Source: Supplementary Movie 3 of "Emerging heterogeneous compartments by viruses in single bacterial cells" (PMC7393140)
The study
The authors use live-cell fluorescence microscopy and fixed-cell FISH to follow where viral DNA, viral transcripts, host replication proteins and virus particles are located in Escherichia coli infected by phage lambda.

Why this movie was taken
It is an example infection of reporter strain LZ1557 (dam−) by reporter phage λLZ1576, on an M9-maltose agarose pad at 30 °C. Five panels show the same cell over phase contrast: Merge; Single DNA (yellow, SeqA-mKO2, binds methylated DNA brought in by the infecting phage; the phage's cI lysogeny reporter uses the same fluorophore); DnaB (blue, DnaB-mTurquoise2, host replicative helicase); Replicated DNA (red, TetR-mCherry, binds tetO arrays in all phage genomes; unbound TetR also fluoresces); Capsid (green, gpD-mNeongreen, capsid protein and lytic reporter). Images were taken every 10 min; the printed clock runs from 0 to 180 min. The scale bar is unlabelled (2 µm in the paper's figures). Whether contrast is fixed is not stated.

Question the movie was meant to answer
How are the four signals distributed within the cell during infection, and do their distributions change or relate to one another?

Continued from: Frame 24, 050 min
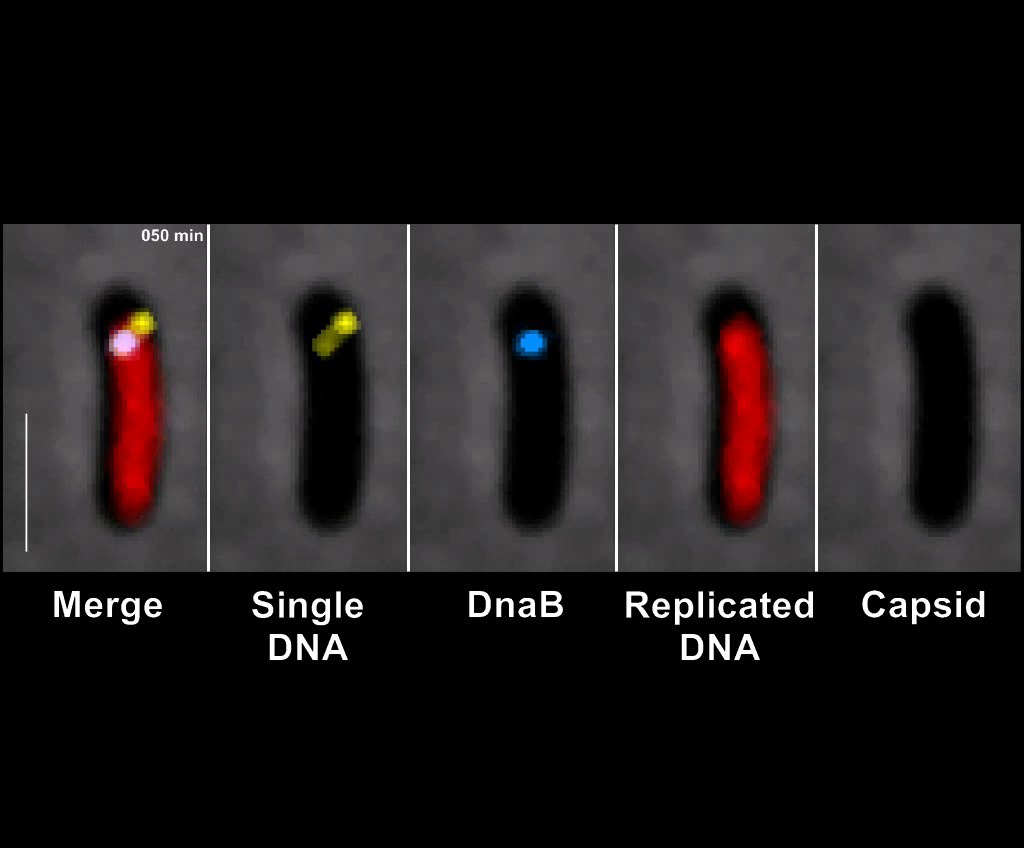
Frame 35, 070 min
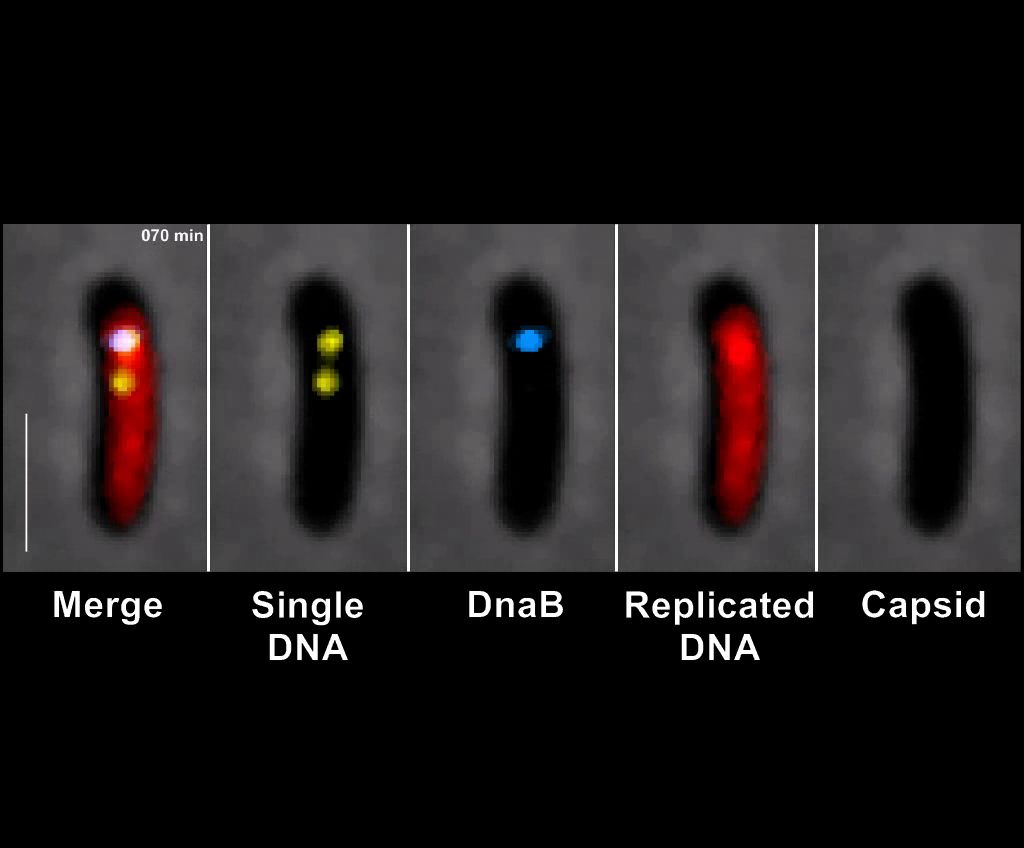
Phage replication is probably becoming visible: TetR now has a bright patch where DnaB and one SeqA focus overlap, and it is dimmer in the opposite half. The brightening had begun at 60 min, as expected if newly made tetO-bearing genomes accumulate near the helicase and draw TetR from the free pool, though the patch is still modest over that background.

SeqA gathered into one bright focus at 60 min, then became two dimmer, similar foci along the cell at 70 min. That even split suits two hemimethylated daughters better than the unequal parts at 50 min, but two co-infecting genomes that meet and part remain possible. Only the poleward focus has DnaB, so perhaps one copy is the main template.

DnaB nearly vanished at 60 min while SeqA stayed sharp, then returned strongly. Helicase may have been released and reloaded, or lain out of focus; either way its association is not continuously visible, and bleaching alone cannot explain the loss. gpD remains undetectable.

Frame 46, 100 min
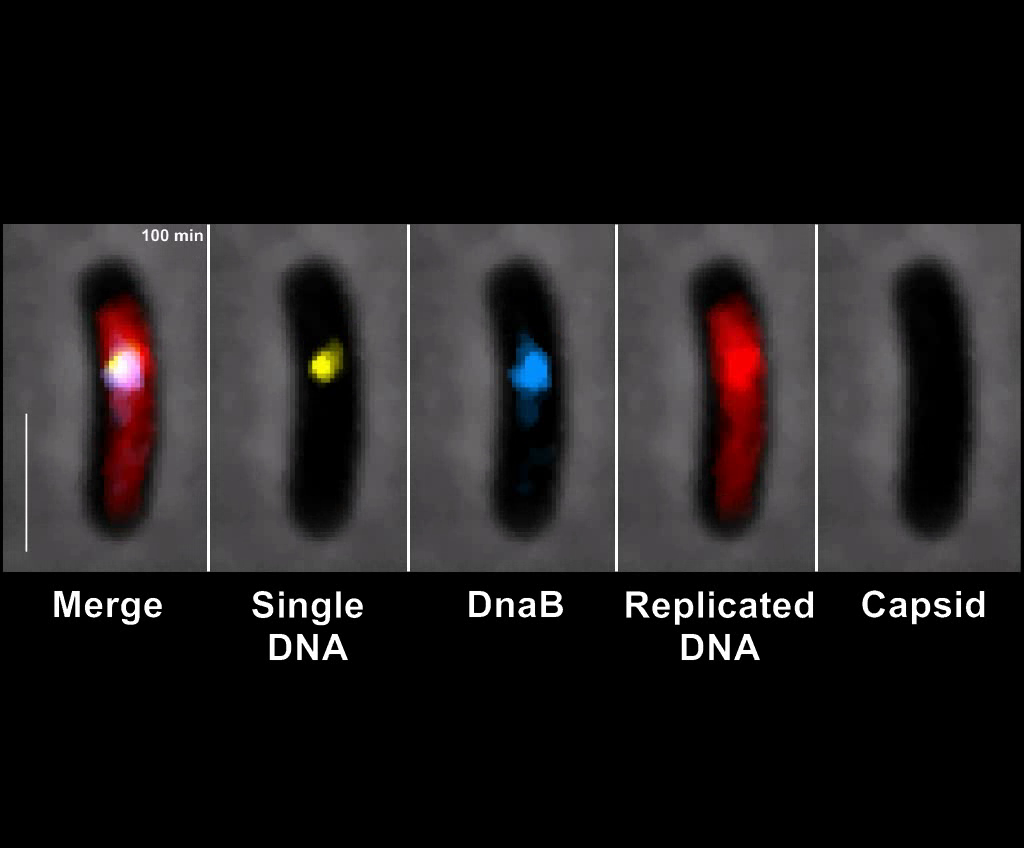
The infected cell is probably building a local pool of phage genomes. TetR's patch has enlarged and brightened where SeqA and DnaB overlap, while the opposite half has dimmed, as expected if new tetO arrays are drawing in free TetR. Dilution by growth (the host has lengthened) or bleaching could add to the dimming, but would not create the patch.

The two SeqA foci came together by 80 min and stayed as one cluster, with a dim arm at 100 min, while the whole group shifted toward midcell. Their separation at 70 min was therefore temporary, and still cannot tell sister copies from two phages. DnaB weakened at 80 min, recovered by 90, and now covers a larger area than SeqA. That suits helicase working on unmethylated copies that SeqA cannot mark. Faint DnaB patches elsewhere suggest the phage has not captured all of it, though contrast may differ.

Neither gpD nor a cell-wide cI-reporter signal is visible, so amplification precedes any visible sign of fate.

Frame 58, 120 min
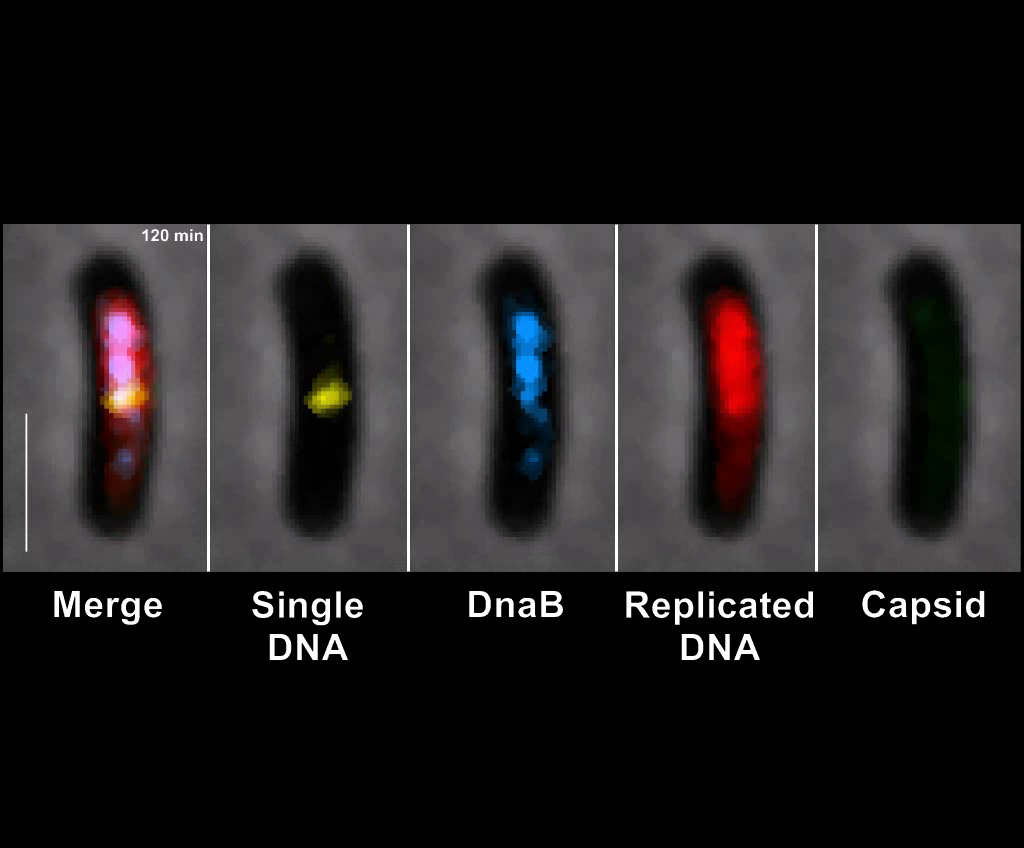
The phage has probably expanded its replication zone and begun late gene expression. TetR's patch has grown into a bright domain filling most of one half of the cell up to about midcell, while the other half has dimmed further, as expected if accumulating tetO arrays are drawing in free TetR.

SeqA split into two foci at 110 min with DnaB between them, then merged by 120 min into one broader, dimmer cluster at midcell, on the edge of the TetR domain. DnaB has spread from one cluster into a chain through that domain, brightest where SeqA is almost absent. This strengthens the idea that helicase now works mainly on unmethylated copies, leaving the original strands a minority at the margin. Its weak patches beyond midcell could be host forks.

gpD appears for the first time, as a faint, cell-wide haze. This probably marks newly made, unassembled protein and a lytic course, although it is near background. No capsid foci or cell-wide cI-reporter signal are visible.

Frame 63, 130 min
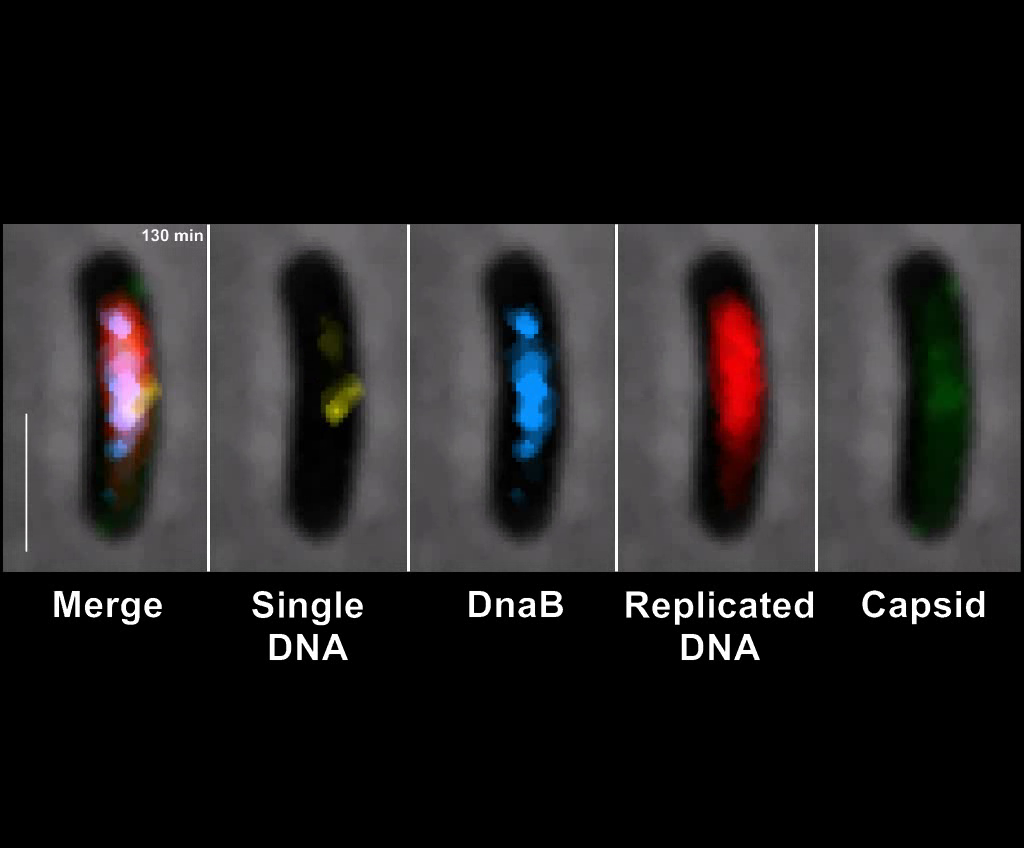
The infected cell is now clearly making late protein, which supports the lytic course only hinted at 10 min ago. gpD has brightened throughout the cell, as expected if most of it is still unassembled. It is modestly stronger near midcell, beside the SeqA and DnaB signals, with small patches at the cell edge near both poles. In other work, gpD stabilizes lambda heads as they fill with DNA, so the midcell enrichment may be early assembly beside the genome pool, but it is too diffuse to call capsids.

The phage genome pool has spread: TetR's bright domain now passes midcell and tapers into the other half. DnaB's mass has moved with it, from a chain in one half to a large cluster around midcell, leaving a separate focus nearer the pole. Replication is therefore probably continuing across a wider territory.

SeqA is a dimmer streak at one side of midcell plus a faint patch within the TetR domain. Parental strands may have parted again, though a focus shift could contribute.

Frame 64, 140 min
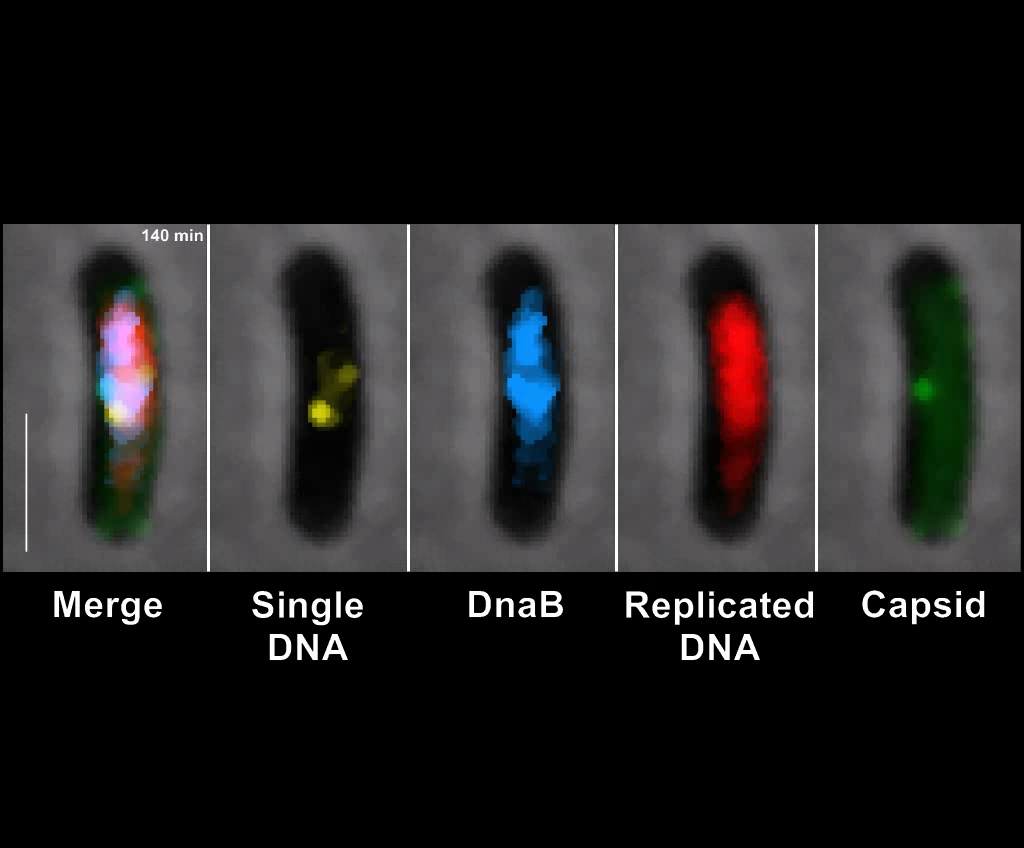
The infected cell has probably begun assembling phage heads: gpD now forms its first compact focus, near midcell at one flank of the TetR domain, where it overlaps the edge of DnaB. The cell-wide gpD haze remains and is brighter, so late protein is probably still being made and mostly unassembled. The focus could be a cluster of DNA-filled heads decorated with gpD beside the genomes they package, though an aggregate would look the same until it persists or multiplies.

Phage replication appears to be occupying more of its territory. DnaB's separate poleward focus has joined the main mass, forming two broad lobes through most of TetR's domain. TetR itself has barely changed in brightness or reach since 130 min, so this image shows more helicase signal in the pool without clear new growth of the pool.

SeqA has condensed into a bright focus near one side of midcell, with a dim arm to a weaker spot across the cell. It lies close to gpD but not on it, so packaging of those parental strands is not shown. Its recovery makes bleaching an unlikely cause of the earlier dimming.

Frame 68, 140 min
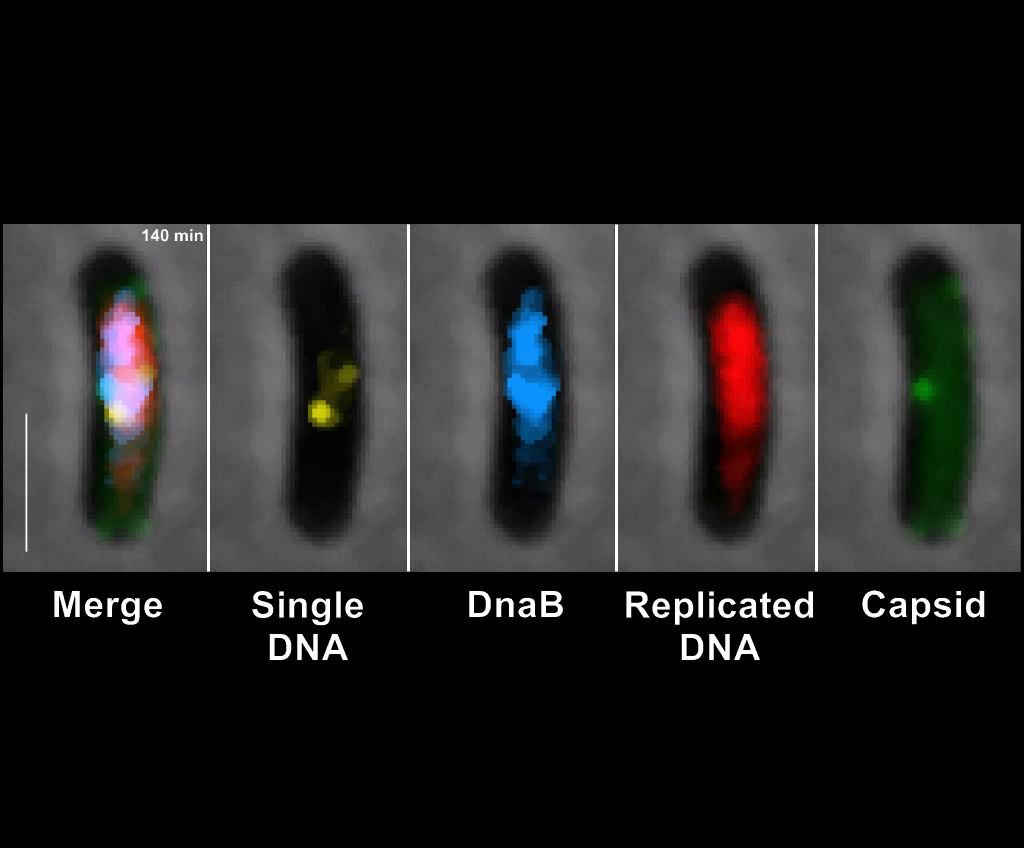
The infection has not advanced: the clock still reads 140 min, and SeqA, DnaB, TetR and gpD are distributed exactly as before, so this is the same time point held on screen. The gpD focus beside the genome pool therefore still rests on one image, and its persistence here does not separate phage heads from an aggregate.

The small offset between SeqA and gpD should be read with care. DNA reeled into a lambda head is probably stripped of bound proteins and closed to SeqA and TetR, so packaged genomes could lie within the gpD focus without either marker. If heads are assembling, the next time points should show the focus brightening or new foci appearing around the TetR domain, perhaps as the diffuse gpD pool is drawn down, unless synthesis keeps replenishing it.

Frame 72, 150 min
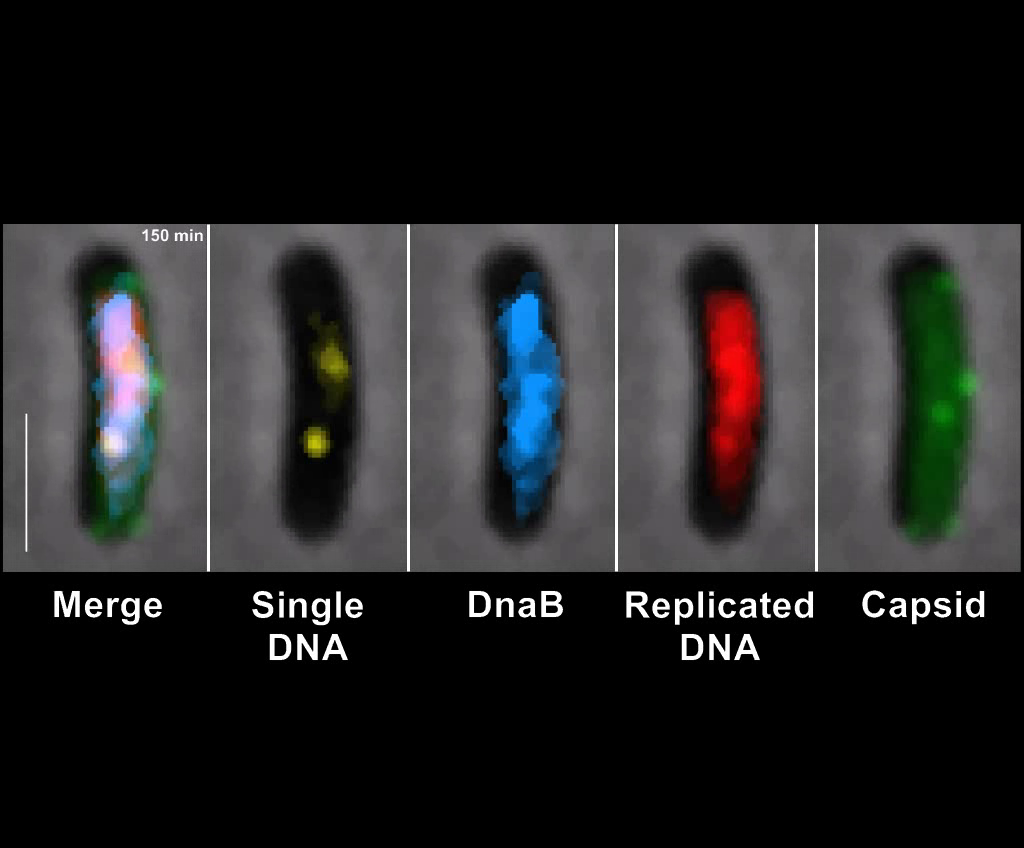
The phage genome pool has spread farther along its host: TetR has brightened in the formerly dim half, where new genomes are probably diffusing, being copied, or both. DnaB now runs as a broad, uneven band from well inside the first half of the cell into much of the other, but this is weaker evidence for replication there. In the paper's uninfected and lysogenic cells (Supplementary Movies 1 and 2) the DnaB channel also brightens by this stage together with its background, so part of the faint spread may not be helicase recruited by the phage.

SeqA's compact focus has moved into the newly occupied half and sits on a small TetR bright spot, while a dimmer, broader patch lies in the original part of the pool, in a gap between DnaB's brightest lobes. Sister copies or two infecting genomes remain possible, and the broad patch may include SeqA loosely held by the dense phage DNA.

Head assembly gains support because gpD now has two foci, one within the genome pool near midcell and one at the cell edge, opposite the earlier flank. The earlier focus is gone from its place, so it may have moved or dispersed. The cell-wide gpD haze has brightened rather than been drawn down, so synthesis probably still outpaces assembly. The host remains intact.

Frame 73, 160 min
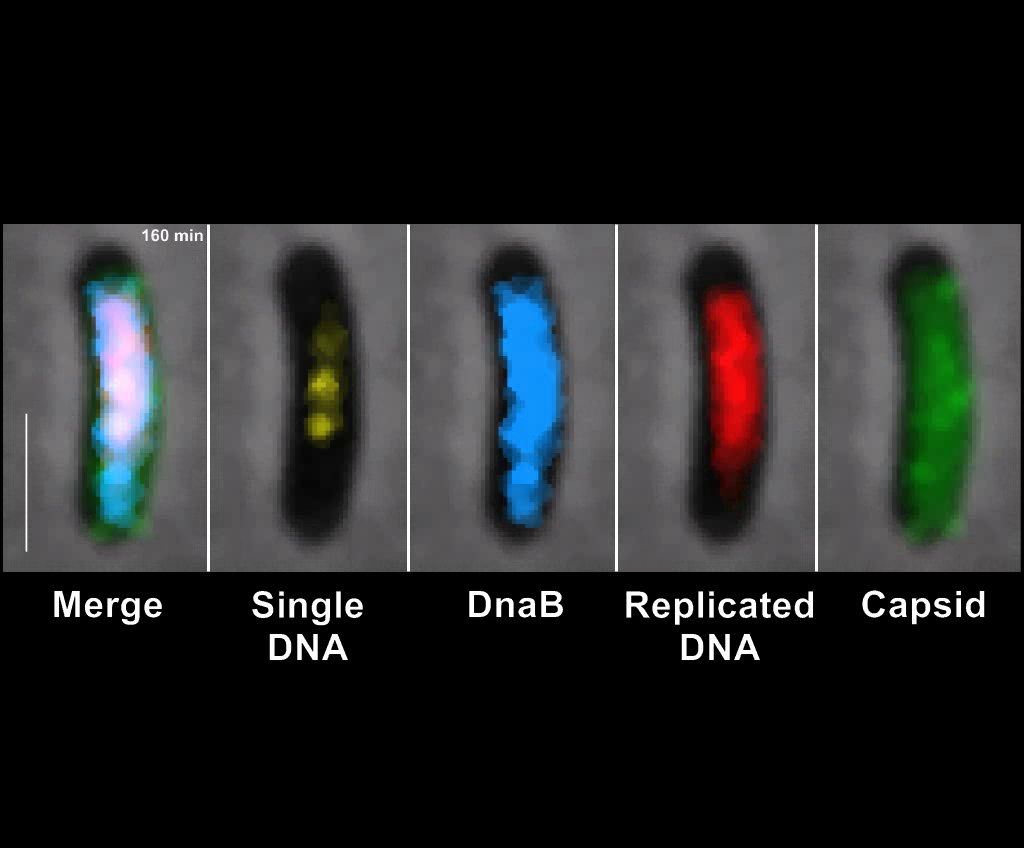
The phage genome pool probably still occupies a growing share of its host: TetR has become more even and bright around midcell but still tapers before the far pole. DnaB's lobes have fused into an almost continuous band through the TetR domain, with a separate lobe beyond it toward that pole. The lobe beyond the genome pool may be host forks, unbound helicase or the late brightening of this channel seen in uninfected cells too (the paper's Supplementary Movie 1). The flat, apparently saturated DnaB signal hides individual clusters and prevents any estimate of amount.

SeqA now marks two similar foci near midcell and a dimmer, diffuse patch deeper in the original half of the pool. The two foci suit two daughters of one genome, or two phages. The third patch does not safely add another genome: it is broad and lies within the TetR domain, so it may be SeqA held weakly by dense, unmethylated phage DNA.

gpD has brightened cell-wide while the compact foci have given way to broad, uneven patches, strongest at the same midcell edge as 10 min ago. Clusters may have loosened, left focus or become less distinct against the brighter haze. In other work, gpD foci in lytic cells were suggested to be centres of phage assembly [PMC5303824]. The host remains unlysed.

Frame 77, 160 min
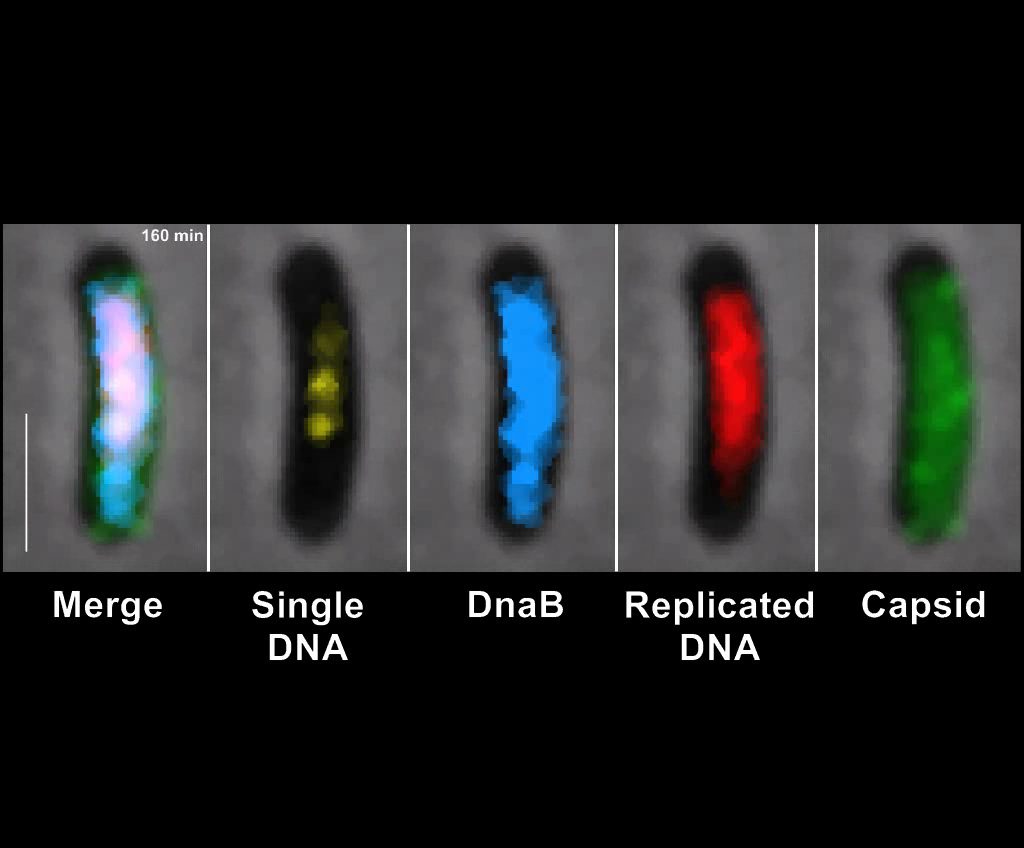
The infection has not advanced: the clock still reads 160 min, and SeqA, DnaB, TetR and gpD are distributed exactly as before, so this is the same time point held on screen. The two SeqA foci with a diffuse third patch therefore still rest on one image, as does the loss of compact gpD foci.

The next time points can test what the late protein is doing. If heads are assembling, gpD should gather again into foci that persist or multiply near the TetR domain; if it stays diffuse, most is probably unassembled or in heads too scattered to resolve. In other work, lambda's holin ends the infection by abruptly opening the inner membrane so that endolysin can reach the cell wall. The host's dark, intact outline in phase contrast shows that it has not yet lysed, leaving the cell able to go on making phage DNA and protein.

